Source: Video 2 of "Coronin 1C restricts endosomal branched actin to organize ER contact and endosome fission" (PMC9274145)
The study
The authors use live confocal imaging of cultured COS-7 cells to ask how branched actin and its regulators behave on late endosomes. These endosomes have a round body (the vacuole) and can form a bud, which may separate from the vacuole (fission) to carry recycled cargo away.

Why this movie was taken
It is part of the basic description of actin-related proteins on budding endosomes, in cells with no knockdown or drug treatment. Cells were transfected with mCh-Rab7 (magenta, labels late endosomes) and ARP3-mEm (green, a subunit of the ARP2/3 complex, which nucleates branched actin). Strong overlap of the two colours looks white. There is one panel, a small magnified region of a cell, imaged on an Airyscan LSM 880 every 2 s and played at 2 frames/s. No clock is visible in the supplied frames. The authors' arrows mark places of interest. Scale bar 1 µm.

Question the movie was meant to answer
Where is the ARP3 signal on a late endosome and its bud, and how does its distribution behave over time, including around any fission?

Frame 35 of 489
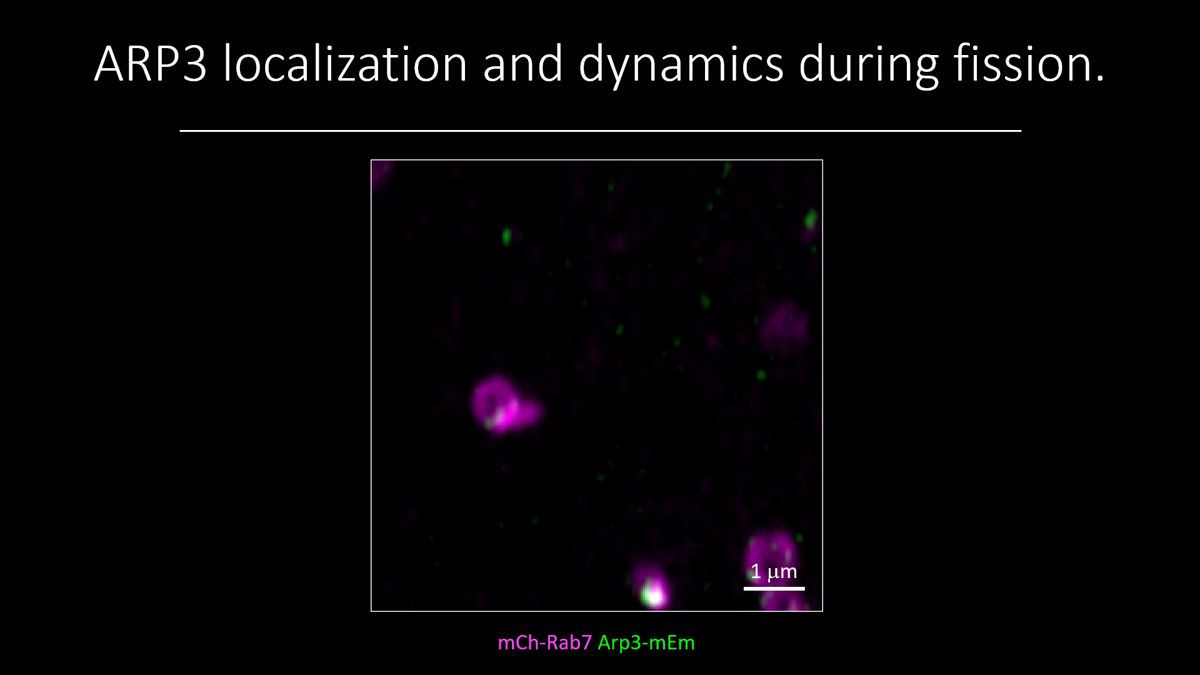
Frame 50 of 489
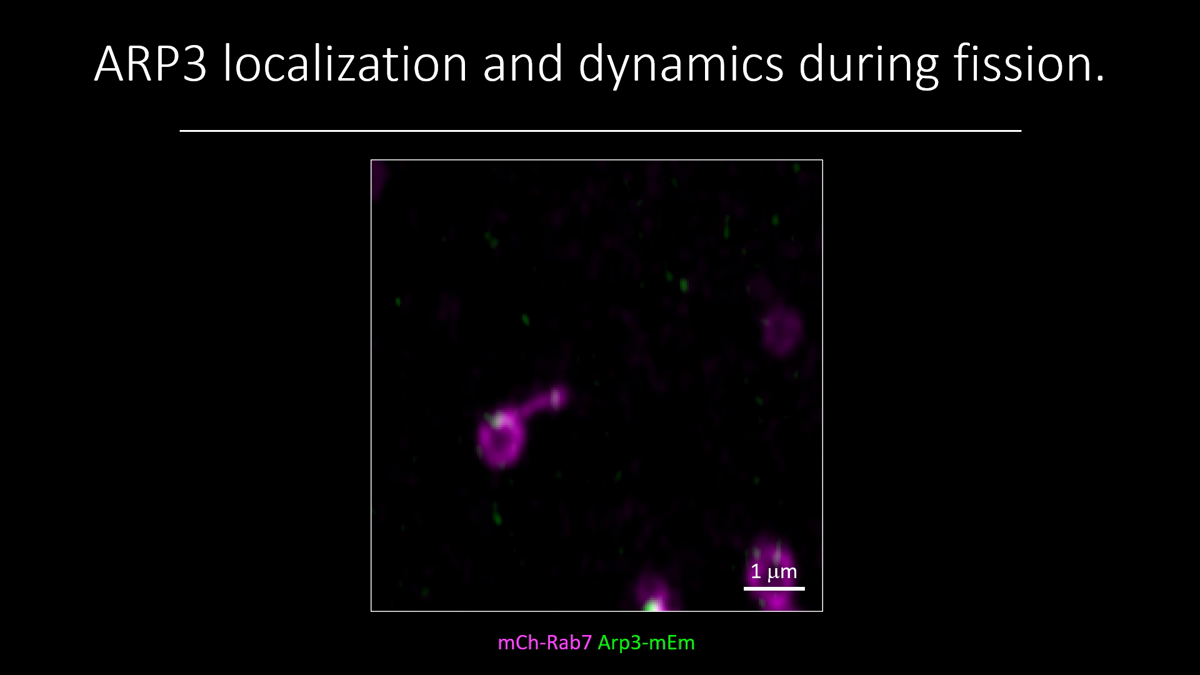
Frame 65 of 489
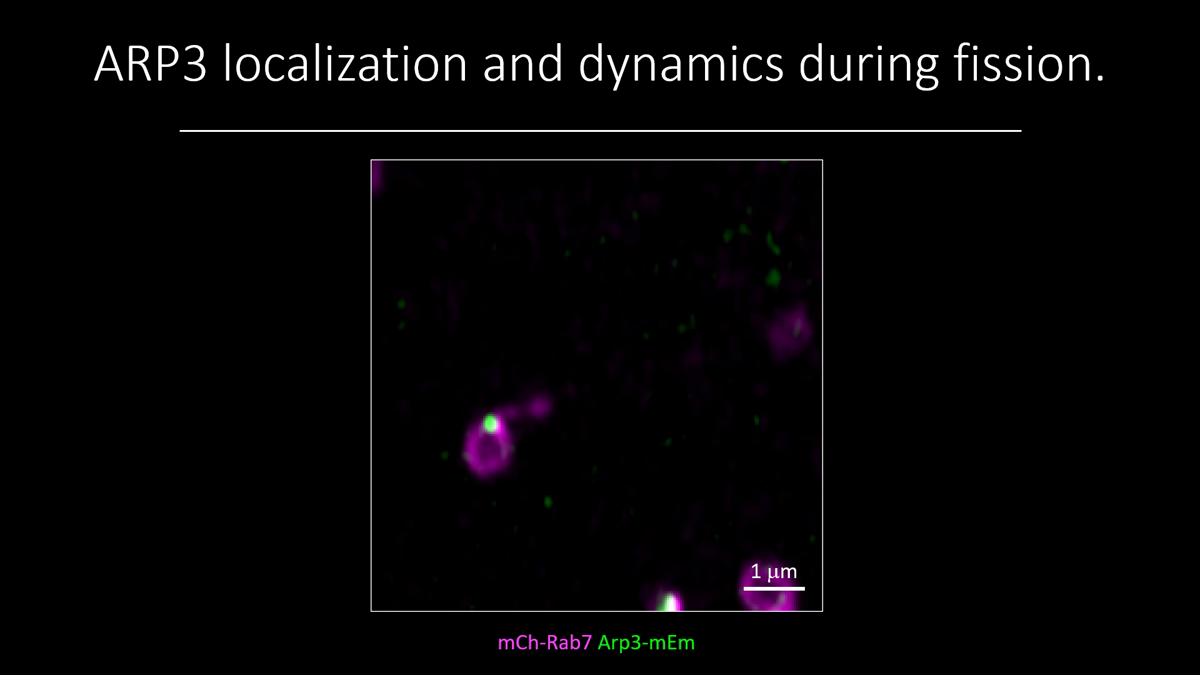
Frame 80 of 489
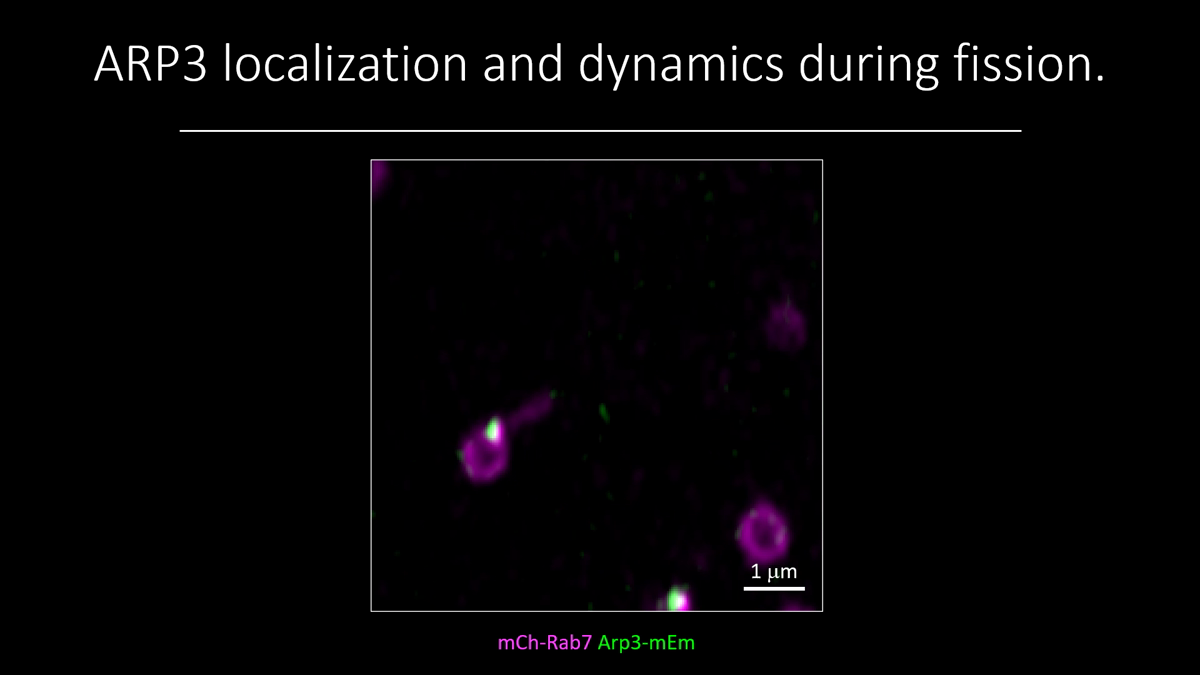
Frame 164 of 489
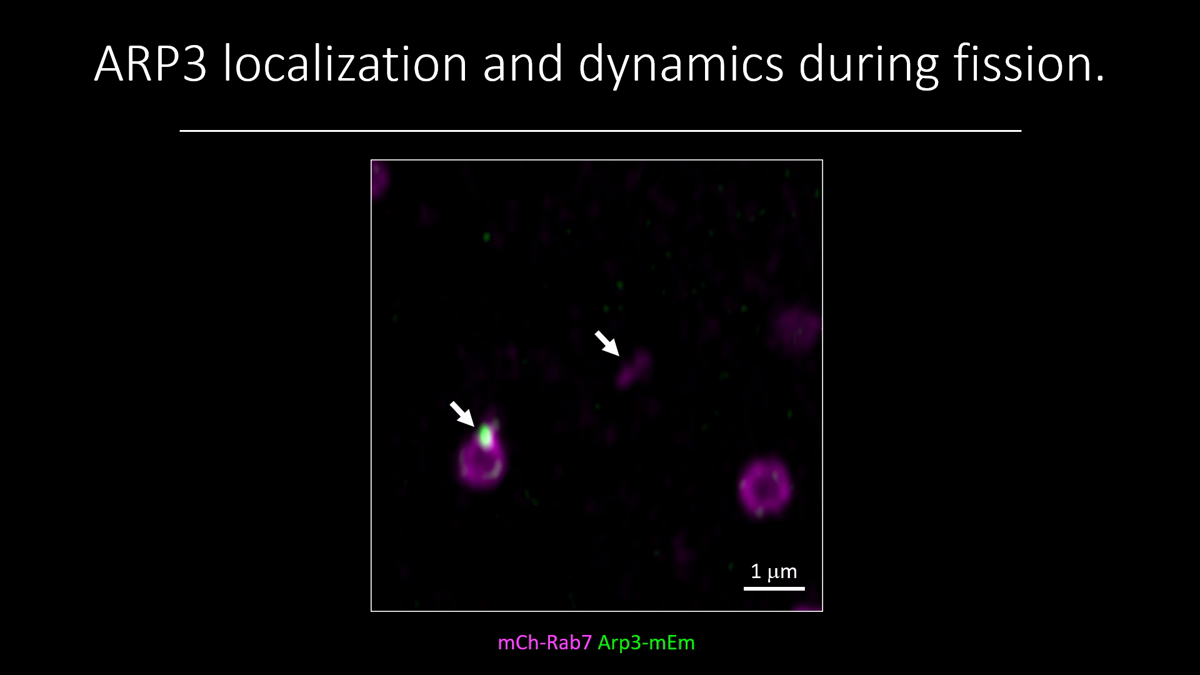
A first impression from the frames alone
The ARP3 domain usually sits at the rear of the moving vacuole and seems to reorient when travel direction changes. Seen in frames: by frame 50 the bud has swung from the side facing the vacuole's travel to the side behind it. From about frames 50 to 391 the vacuole creeps mostly one way, with ARP3 at its trailing pole. A brief sideways turn (frames 315-330) puts ARP3 on the rear shoulder, the opposite turn (345-360) puts it on the other shoulder, and the larger sideways step at 410-421 again leaves it behind. The smallest steps (about 391-410, 421-438) do not fit, and 360-391 fits only partly. After fission I estimate about 2 µm net travel by frame 391, near 0.1 µm/s, much slower than the carrier. Neighbours move in other directions, so shared drift does not explain it. Established: branched actin can propel vesicles with a rear comet, and a drag-bearing tether would also trail. Inference: the 'rolling or sliding' in my notes may be alignment of the domain with motion, through actin pushing, drag on an actin-tethered patch, or motors pulling from the opposite pole. One vacuole in one plane cannot separate cause from coincidence.

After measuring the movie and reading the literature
ARP3 patch trails one slowly moving endosome
In one late endosome the ARP3 patch lay behind the vacuole in 12 of 14 steps and tended to fall behind after a move rather than lead it, but one endosome cannot separate this from chance, and in a sister movie the actin patch was in front or at the side during the fast phase.

What cannot be tested comes first. There is one trackable ARP3 endosome, in one plane, with no actin, microtubule or drug data. Cause is therefore untested, and the claim extends no further than this endosome.

A late endosome keeps an ARP3 patch at the neck from which a bud breaks off. The first reader saw this patch trail the creeping vacuole and turn when the vacuole turned. These are two claims.

Rear position is seen. The movie contains 20 different images. In frames 42-398 the patch is behind in 12 of 14 steps and never in front; over all 19 steps it is behind in 12, and it starts squarely in front. The vacuole covers 2.2 µm in 20 s after fission, while a neighbour goes the other way.

Reorientation is undecided. Measured with the patch direction averaged across each step, alignment is no better than shuffled bearings (p=0.38 for all steps, 0.07 for frames 42-398). For most of the run neither heading nor bearing changes much, so little is being tested. Measured after each step, alignment does beat shuffling and every circular shift in some windows (n=9, p=0.006; n=14, p=0.002), but not with all steps (n=10, p=0.13). The patch is more rearward after a step than before it (-0.60 against -0.18, n=10, p=0.04), more than centre jitter gives. The windows overlap and are uncorrected.

This order suits a patch that lags behind a moving or pivoting vacuole. Pushing should make the earlier patch position predict travel, and it does not. At two swings the vacuole passes a nearly still patch (0.05 against 0.59 µm; 0.18 against 0.55 µm), though ARP3 is dim at the first and in three other large steps both move together.

Other movies give thin support. None of three clearly repeats it. Video 5 (p=0.015) and Video 4 (p=0.05) show a small after-step shift near the jitter level; Video 3 shows none (p=0.61), and in its fast phase actin is in front or at the side in 6 of 6 steps.

My verdict: passive lag 45%, coincidence 40%, pushing 7%, motors 5%, tilt 3%. The source paper shows this event in Fig. 1 D-F and reports patch position at fission only; I found nothing on travel or patch angle. The nearest work opened, a review, describes actin comets supporting organelle movement. Only the lag would be new, and it needs many endosomes in 3D.

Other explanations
1) Coincidence: patch position set by the bud site, on a vacuole that happens to creep away for about 20 s (about 40%). For: near-constant bearing and heading in frames 57-322; mid-step shuffle null; ARP3 in front at 20->42; V3 front/side, V4 6 side and 2 rear of 8, V5 equals its shuffle (10 rear, 8 side, 1 front of 19). Against: after-step tests in V2 (p=0.002-0.05 in four of eight windows).
2) Actin comet-like pushing (about 7%). For: rear ARP3 on a slow run; comets are known. Against: patch position before a step predicts travel worst (-0.18; shuffle p=0.65-0.95); bearing change does not precede sideways steps (r=0.00); V3 contrary. No actin marker here.
3) Motor pulling at the opposite pole (about 5%): untestable, no motor or microtubule marker.
4) 3D tilt or focus (about 3% as whole cause; probably contributes at 35-57). One plane shown.
Shared drift excluded by opposed neighbour motion.
Sideways-step versus bearing-change correlations for lag: V2 r=-0.30 (p=0.12), r=-0.56 (p=0.02) without the >150 degree swing; V4 -0.52 (p=0.01); V5 -0.34 (p=0.02-0.03); V3 -0.21 (p=0.18); noise-only simulation 5th percentile -0.42.

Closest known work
Nearest opened: PMC4071412 (passages), a review saying polarised actin polymerisation on organelles forms 'comets' that can support movement, citing endocytic vesicles at tips of actin tails in mast cells. Same: actin machinery at one pole of a moving organelle. Differs: propulsion, not a bud-neck patch that lags after vacuole steps. Left as new: only that lag on a Rab7 vacuole, N = 1, unproven.
PMC3098849 (passages): actin said to give motile force for early endosome sorting; no patch direction in the passages read.
PMC9274145 (source, opened): same movie, patch location around fission only.
Abstracts only: PMC6314544 (JMY/LC3 membranes on comet tails); PMC3380866 (actin organises WASH domains); PMC9512794 and PMC5638882 (rotation tracked with translation).

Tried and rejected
Mid-step angle test: null in 8 of 9 subsets, circular-shift ranks 1/7 to 7/19. After-step, before-step and lead/lag tests as reported. My first draft treated the after-step bias as possible centre error; the jitter simulation does not support that and my view moved toward lag.
V3: mid-step -0.13 vs 0.15 shuffled (p=0.01) and after-step p=0.012 for steps >0.08 µm (6 rear, 5 side, 4 front of 15), which is against a pure coincidence reading; gone at larger steps (>0.15 µm mid p=0.29; >0.2 µm after p=0.88), so it reflects a switch from a fast front/side phase to a slow rear phase.
Tracker failures: a check no output; V4 and V5 fits in a check partly locked on bud or patch; V5 displaced; V5 in a check good only to frame 397, so its call-33 statistics (p=0.03) are discarded. The second ARP3 endosome in V2 leaves the field and could not be tracked. Tests that cannot be run here: many ARP3 endosomes, 3D, actin and microtubule markers, ARP2/3 inhibition, microtubule depolymerisation.

